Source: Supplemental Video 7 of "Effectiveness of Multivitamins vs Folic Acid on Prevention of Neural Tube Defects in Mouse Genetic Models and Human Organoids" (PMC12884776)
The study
The authors grow neural tube-like organoids, elongated and with a single lumen, from human induced pluripotent stem cells. They compare folic acid, multivitamins/minerals and inositol added to the medium, in normal organoids and in organoids lacking the acetyltransferase (HAT) domain of GCN5.

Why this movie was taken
It is the wild-type reference, without added supplements, for a set of movies of GCN5 mutant organoids. It shows one organoid, live, between days 5 and 6 of induction. Green is histone H2B-EGFP, which marks the DNA of all cells, so nuclei and chromosomes are visible. Single panel, labelled WT; spinning disc confocal, about 5 slices 2.5 µm apart per time point (how they were combined for the movie is not stated). One frame every 3 min for 3 h; the printed clock reads hours:minutes:seconds. Scale bar 15 µm.

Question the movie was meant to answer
How many cells divide in a wild-type organoid over this period, where in the tissue do they divide, and how long does each stage of mitosis last?

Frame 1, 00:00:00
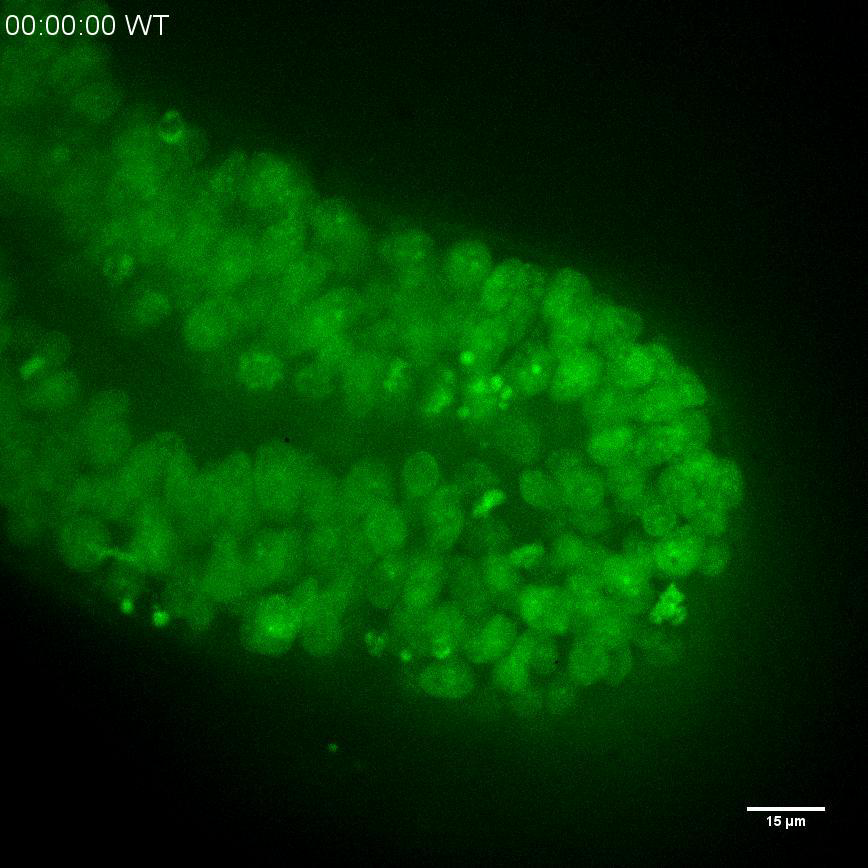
The organoid's wall is a neuroepithelium wrapped around one lumen, closed at the rounded tip, with nuclei crowded several deep. In neuroepithelia generally, each cell spans the wall from the outer basal side to the apical surface at the lumen. Its nucleus shuttles between them with the cell cycle, replicating DNA away from the lumen and reaching the apical surface to divide. H2B-EGFP reports how tightly chromatin is packed, so condensing chromosomes, metaphase plates and separating sister sets can be timed, giving the wild-type baseline for GCN5 HAT mutants. GCN5 acetylates histones, so its loss could alter proliferation or mitotic progression.

At the start the tissue is already cycling. Most nuclei are smooth, diffuse interphase ovals, but two short, roughly parallel chromatin bars lie about 12 µm apart near the tip, one beside the lumen and one slightly deeper. At only 4 to 5.5 µm long, they are more likely separated sister sets than metaphase plates. Another short bar lies along the same wall farther from the tip, and one lies at the lumen of the opposite wall, so several divisions may be ending. A coarsely textured nucleus at the lumen of the opposite wall could be entering or leaving mitosis. Some cells are probably dying too: small, round, dense beads cluster near the lumen and along the basal edge, more like apoptotic fragments than chromosomes. The irregular clump at the tip's outer margin could be either; a single frame cannot tell.

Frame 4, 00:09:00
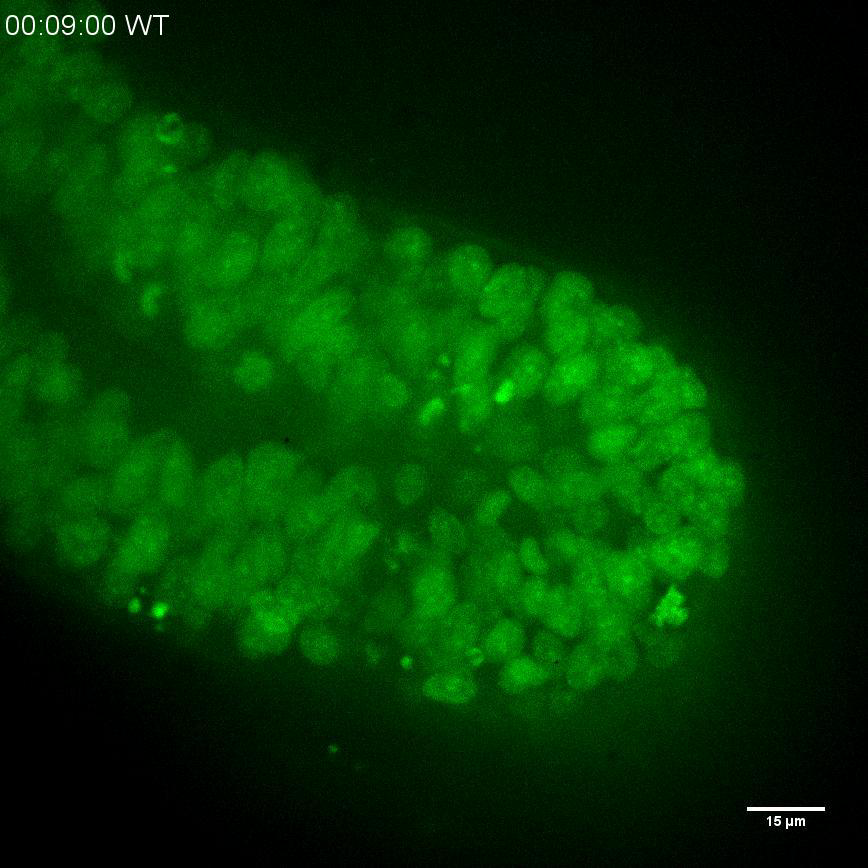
Several divisions are finishing at once. Near the tip, the bar beside the lumen never splits; over nine minutes it broadens and fades into a small, smooth oval, while the deeper bar rounds into a crescent. They are best read as sister sets in late anaphase or telophase, now decondensing as nuclei re-form, one at the apical surface and one slightly deeper. Farther along, two small nuclei across the lumen appear at 00:09 as matched crescents, each nearly 6 µm long and about 9 µm apart, as newly separated daughters would. The short bar farther from the tip softens in place into a narrow oval, so it too was probably one sister set.

At the lumen of the opposite wall, another bar stays compact but only 4 to 5 µm long. That again suggests a sister set, and a looser clump that began about 9 µm away rounds into an oval and could be its partner. Close by, separate round beads draw together into one dense mass by 00:09, more like apoptotic fragments regrouping than chromosomes aligning. The textured nucleus at the lumen grows smoother and forms no plate, giving no sign of mitotic entry. The tip clump persists almost unchanged, slightly favouring a dying cell.

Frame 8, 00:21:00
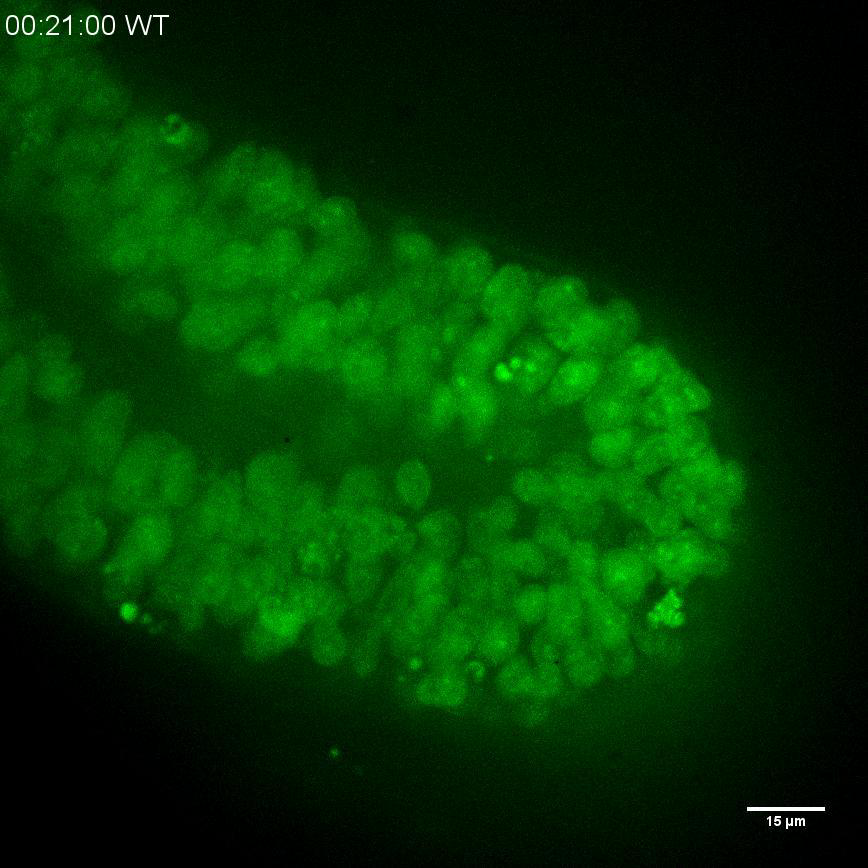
The cells that were finishing mitosis return to interphase. The short bar at the lumen broadens by 12 min and is a soft oval beside the lumen by 15 min, without splitting, as a telophase sister set should. The crescents farther from the tip and the daughters near the tip also lose their sharp outlines, consistent with chromatin decondensing. All of these sets were already separate or out of view when the movie began, so this shows only the end of telophase, not its full length. No new plate forms in this interval, leaving a short lull in visible mitosis.

The neighbouring dense mass takes another path: between 12 and 15 min it resolves into round, smooth, unequal beads that then spread apart. Anaphase would give two matched sets. Separate beads were already there at the start, so these are probably fragments of a cell that died earlier, jostled together and apart again, rather than a nucleus breaking up now. They should not count as a division. The tip clump still forms no plate, further favouring death, though a stalled mitosis is possible. A newly visible speckled patch deep in the wall on the near-tip pair's side could be condensing chromosomes or another dying cell.

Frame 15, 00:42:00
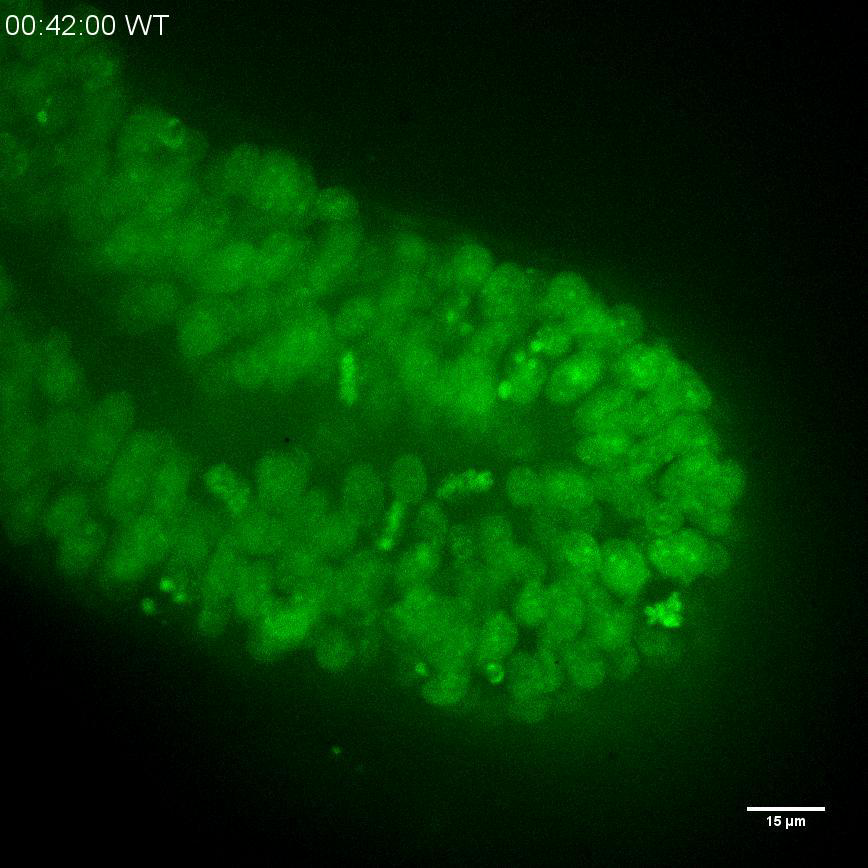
A new group of progenitors enters mitosis, nearly all at or near the lumen, as expected if nuclei reach the apical side before dividing. In one wall, a textured nucleus at 27 min tightens into a clump by 30 min, then a bar by 36 min that is sharp by 42 min: prophase to metaphase in roughly 9 to 12 min. Its plate stands perpendicular to the lumen, so the spindle probably lies parallel to it, which would place both daughters along the apical surface.

Across the lumen, a plate swings through more than 45° between 36 and 42 min while staying in place. A slightly deeper neighbour goes from bar to blurred clump and back to a bar at a new angle, as a tumbling plate would. Their spindles are probably still being oriented by cortical pulling forces. Farther from the tip, a thicker, clumpy bar looks like prometaphase. None has visibly entered anaphase.

The fragmented chromatin stays as scattered beads and the tip clump never aligns, strengthening the case for cell death in both.

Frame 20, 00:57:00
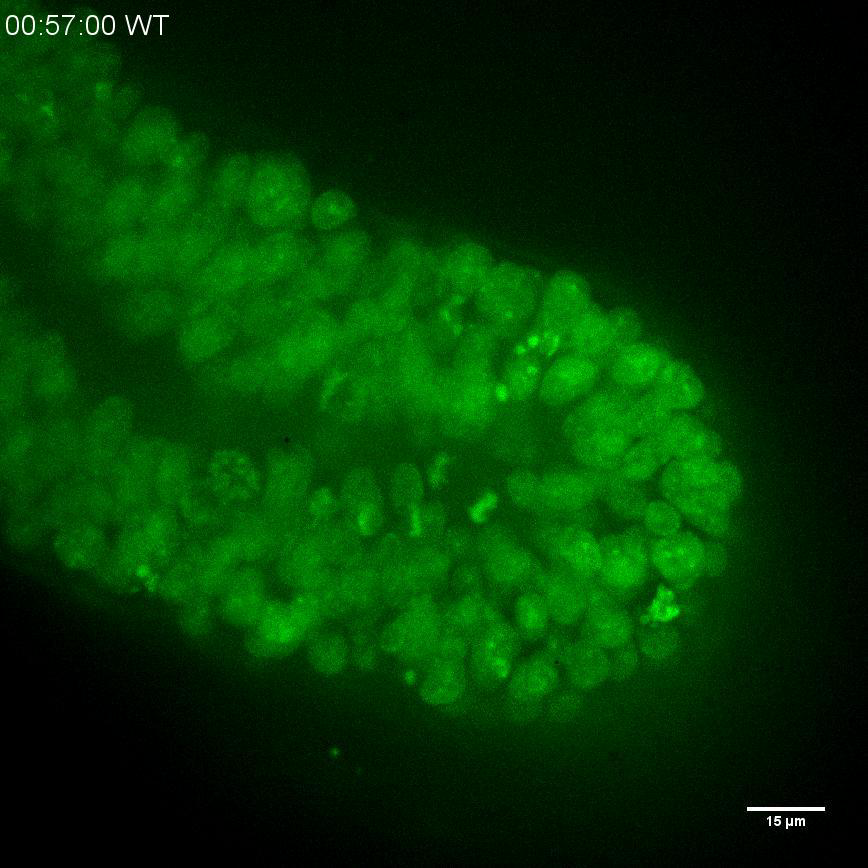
Two progenitors enter anaphase almost together, giving the first full plate-to-daughters sequences. The cell beside the lumen turns its plate from edge-on at 48 min to a ring at 51 min, as if seen down the spindle axis, and by 54 min has two sets about 10 µm apart. Its deeper neighbour goes from one bar at 51 min to close parallel bars at 54 and about 10 µm by 57 min. Both plates existed by about 36 min, so alignment and checkpoint waiting took at least 15 min, whereas separation takes 3 to 6 min once cohesin is presumably cleaved. The deeper cell's daughters separate along the wall, about 10 µm below the visible lumen edge, so not every division looks strictly apical in this plane.

Across the lumen, a plate holds until 54 min, then becomes faint arcs: anaphase onset or tilting. Farther from the tip, a bar becomes a rosette without dividing, probably prometaphase or metaphase chromosomes viewed end-on. The beads and tip clump still resemble dying cells.

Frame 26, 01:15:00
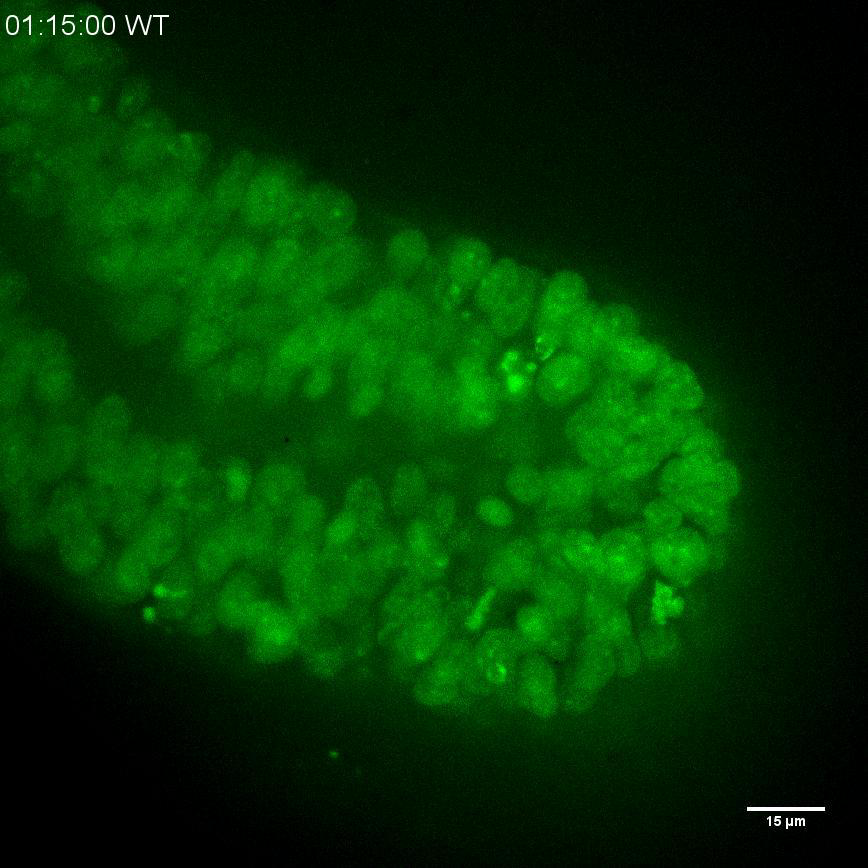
Divisions that began together now run to completion, and a fourth cell enters anaphase. Telophase proves slower than chromosome separation. The two cells that had entered anaphase keep dense bars until about 01:03, then each visible set broadens and smooths into a small oval by 01:12 to 01:15, as chromatin decondenses and envelopes probably re-form. That is 15 to 20 min after separation. One daughter of the lumen-side pair fades, probably leaving the imaged slices. Across the lumen, the faint arcs prove to be anaphase: by 01:00 two bars lie about 11 µm apart along the lumen, and both soften into apical daughters by 01:15.

The rosette farther from the tip, about 9 µm wide until 01:00, splits at 01:03 into two smaller sets, one at the lumen and one just deeper, about 7 to 8 µm apart with a clear gap by 01:06. It was therefore a plate seen face-on, edge-on at 00:45, giving roughly 15 min of metaphase. The set nearer the lumen fades after 01:12, while its sister becomes a dense, short bar.

A new bar, about 9 µm long, sharpens mid-wall, about 20 µm from the visible lumen, possibly a metaphase plate in a non-apical division. The apoptotic-looking beads gather into clusters, perhaps engulfed by neighbours; the tip clump still never divides.

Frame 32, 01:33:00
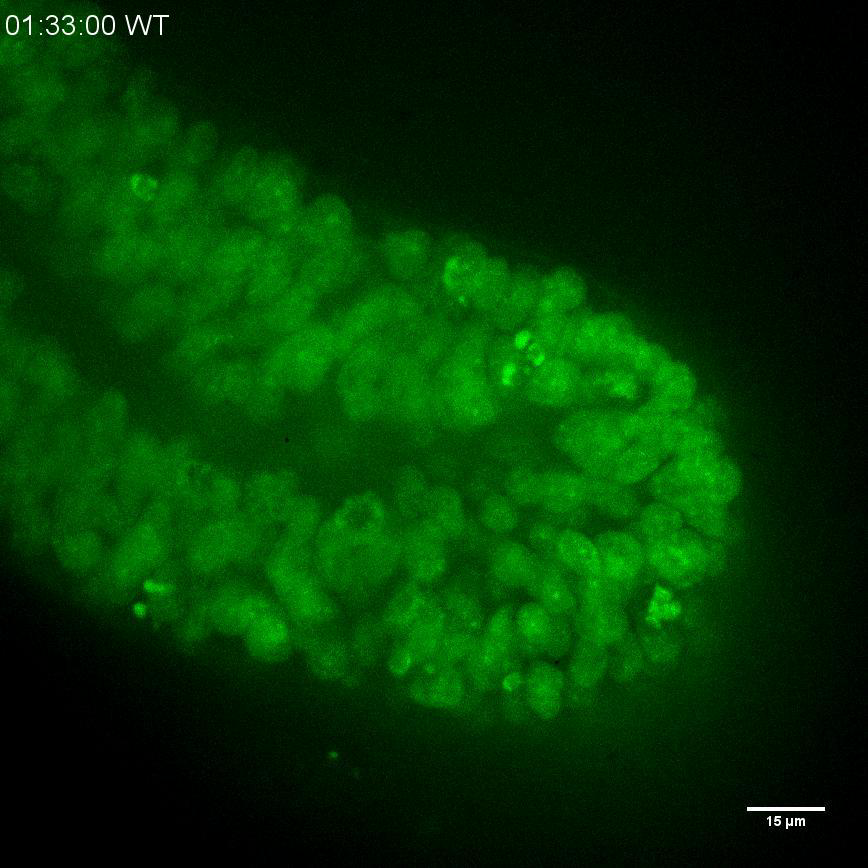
The non-apical division completes. The mid-wall cell's bar loosens into an open clump at 01:18, probably a plate tilting, and by 01:21 two faint chromatin sets lie about 11 µm apart on either side of its old position. They separate roughly along the wall, become small, curled masses by 01:24 to 01:27, then lose definition by 01:30, through decondensation or drift out of the slices. This supports the metaphase reading, and a division some 20 µm from the visible lumen. It could be a basal-type progenitor or a cell whose nucleus had not reached the lumen; H2B alone cannot say.

Meanwhile, the earlier apical daughters dim into ordinary interphase nuclei, and the remaining daughter from the 01:03 division softens from a dense bar into an oval by about 01:27. At the lumen, a nucleus shows chromatin in a textured ring with a dark centre from about 01:21. Its rounded outline holds, so early prophase is more likely than a face-on plate. Near the tip, a ragged clump in cleared cytoplasm appears by 01:27, probably another mitotic entry. Neither divides yet. The fragmented chromatin rearranges without decondensing, and the tip clump persists, both consistent with cell death.

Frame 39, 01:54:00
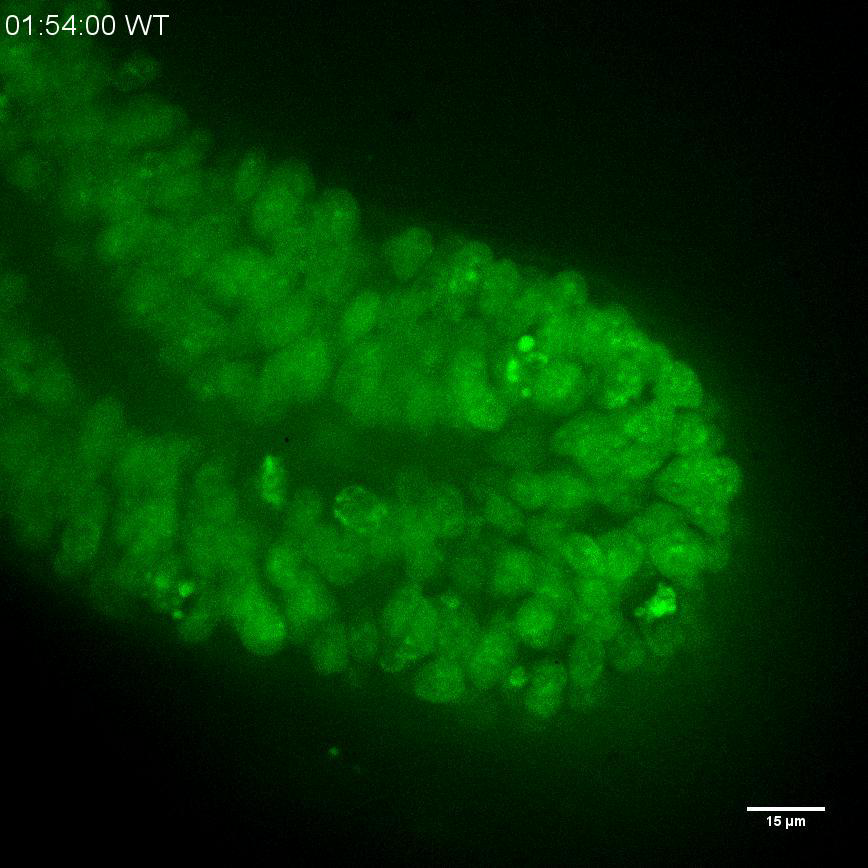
Three more progenitors align their chromosomes, while another lags. At the lumen, a nucleus turns speckled by about 01:39 to 01:42, becomes a clumpy rosette by 01:48 and a sharp plate, about 10 µm long, by 01:51. That is again roughly 9 to 12 min from visible condensation to metaphase. The plate stands perpendicular to the lumen, favouring two apical daughters, and has not split.

Its neighbour has stayed a textured ring or oval since 01:21, over 30 min without a plate, and by 01:54 is a coarse ring with a still-rounded outline. That suggests slow prophase with the nuclear envelope still intact, though H2B does not show the envelope.

Near the tip, the ragged clump forms a plate about 9 µm long by 01:36, confirming mitotic entry, then loosens from 01:48. It keeps its full width and yields no separate sets, so tilting is more likely than anaphase. On the opposite wall, a bar is sharp and about 9 µm long at 01:45, shortens by 01:51 and fades by 01:54, so a division there may have moved out of view.

The tip clump and scattered beads still neither align nor decondense, consistent with dying cells.

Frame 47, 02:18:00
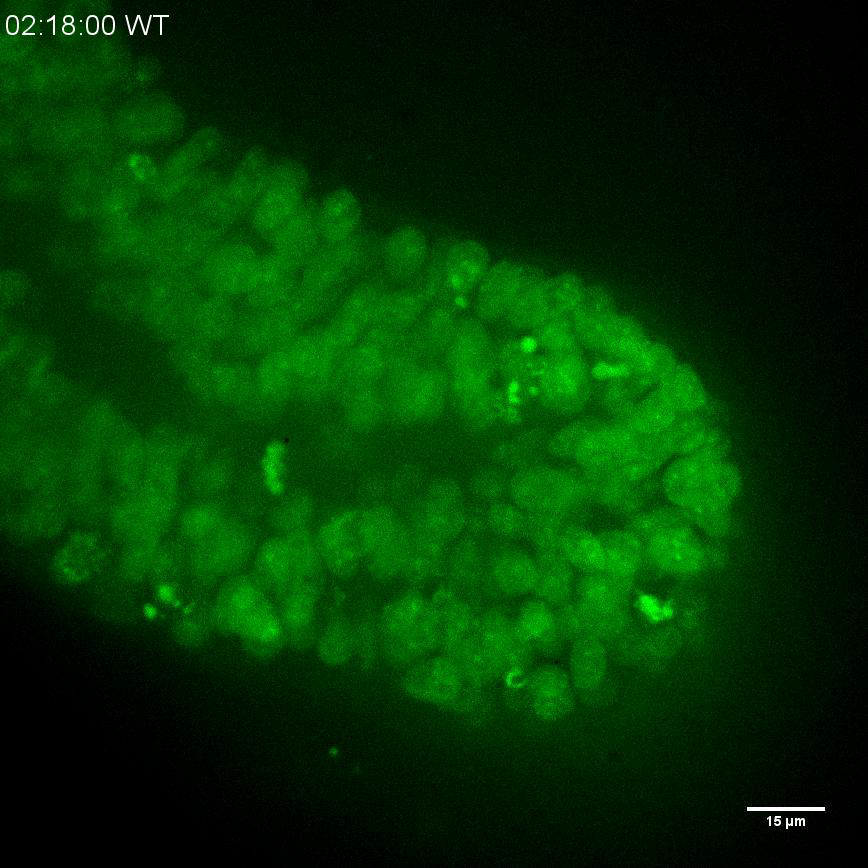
A progenitor far from the tip goes from assembling its chromosomes to separating them, while another waits in metaphase. The far cell's chromatin, an open crescent at the lumen at 01:57, becomes a 10 µm plate perpendicular to the lumen by 02:00, holds it to 02:15, and at 02:18 gives two fainter sets about 7 µm apart: anaphase after roughly 15 min. The other plate at the lumen broadens around 02:03 to 02:09, probably by tilting, then is a sharp bar again at 02:18, unsplit 27 min after it first formed, perhaps with the spindle checkpoint unsatisfied.

Near the tip, the loosened plate spans over 9 µm until 02:00, but from 02:09 only a ring about 6 µm wide remains, turning into a short bar by 02:18. That size fits one sister set, so the cell probably divided between 02:03 and 02:12 with its partner unresolved.

The lumen-side ring breaks into separate clumps between 01:54 and 01:57, as expected at nuclear envelope breakdown, supporting slow prophase. The clumps gather irregularly by 02:06, then lose definition, leaving the outcome unknown.

A nucleus near the basal edge turns speckled from about 02:06 and stays condensed, probably entering mitosis away from the lumen. A small chromatin crescent on the basal side and the persistent beads still look apoptotic.

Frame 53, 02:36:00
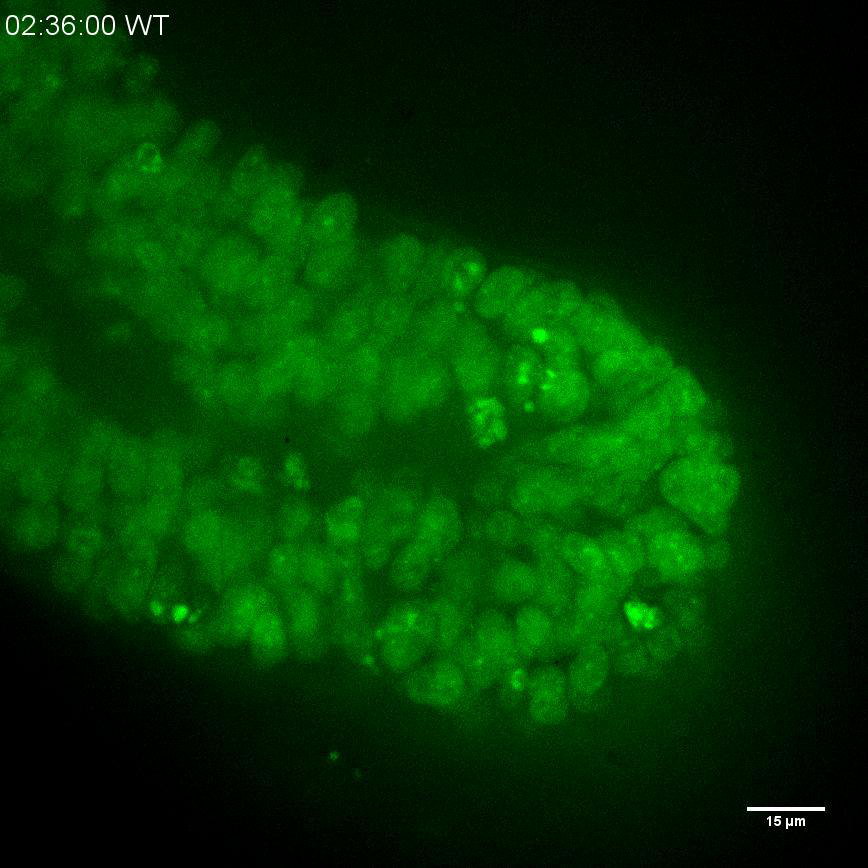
The progenitor that had held its plate at the lumen finally enters anaphase. Its bar stays intact until 02:27 and broadens at 02:30 to 02:33, probably by tilting; by 02:36 two fainter chromatin sets lie about 9 µm apart along the lumen. That is the apical daughter arrangement its perpendicular plate predicted. Metaphase lasted roughly 40 to 45 min, far longer than the 15 to 20 min of other cells, so the long wait was a delay rather than a failed division. Late chromosome attachment keeping the checkpoint active is a likely cause, though untested here.

The division far from the tip completes: its two sets sit about 11 µm apart along the lumen by 02:21, and the one fully in view softens into an oval by 02:30 to 02:33. Near the tip, the short bar also rounds into a small, smooth nucleus, as one daughter would.

On the opposite wall, another progenitor shows a 10 µm bar at 02:24 and again a bar at 02:33, with rosette views between, consistent with a plate being rotated before anaphase.

Near the basal edge, a condensed ring about 9 to 10 µm wide at 02:27 gives way to a ring of only 6 to 7 µm by 02:33 to 02:36. This is probably one sister set after anaphase along the viewing axis, hence a second likely non-apical division. The beads and tip clump still look apoptotic.

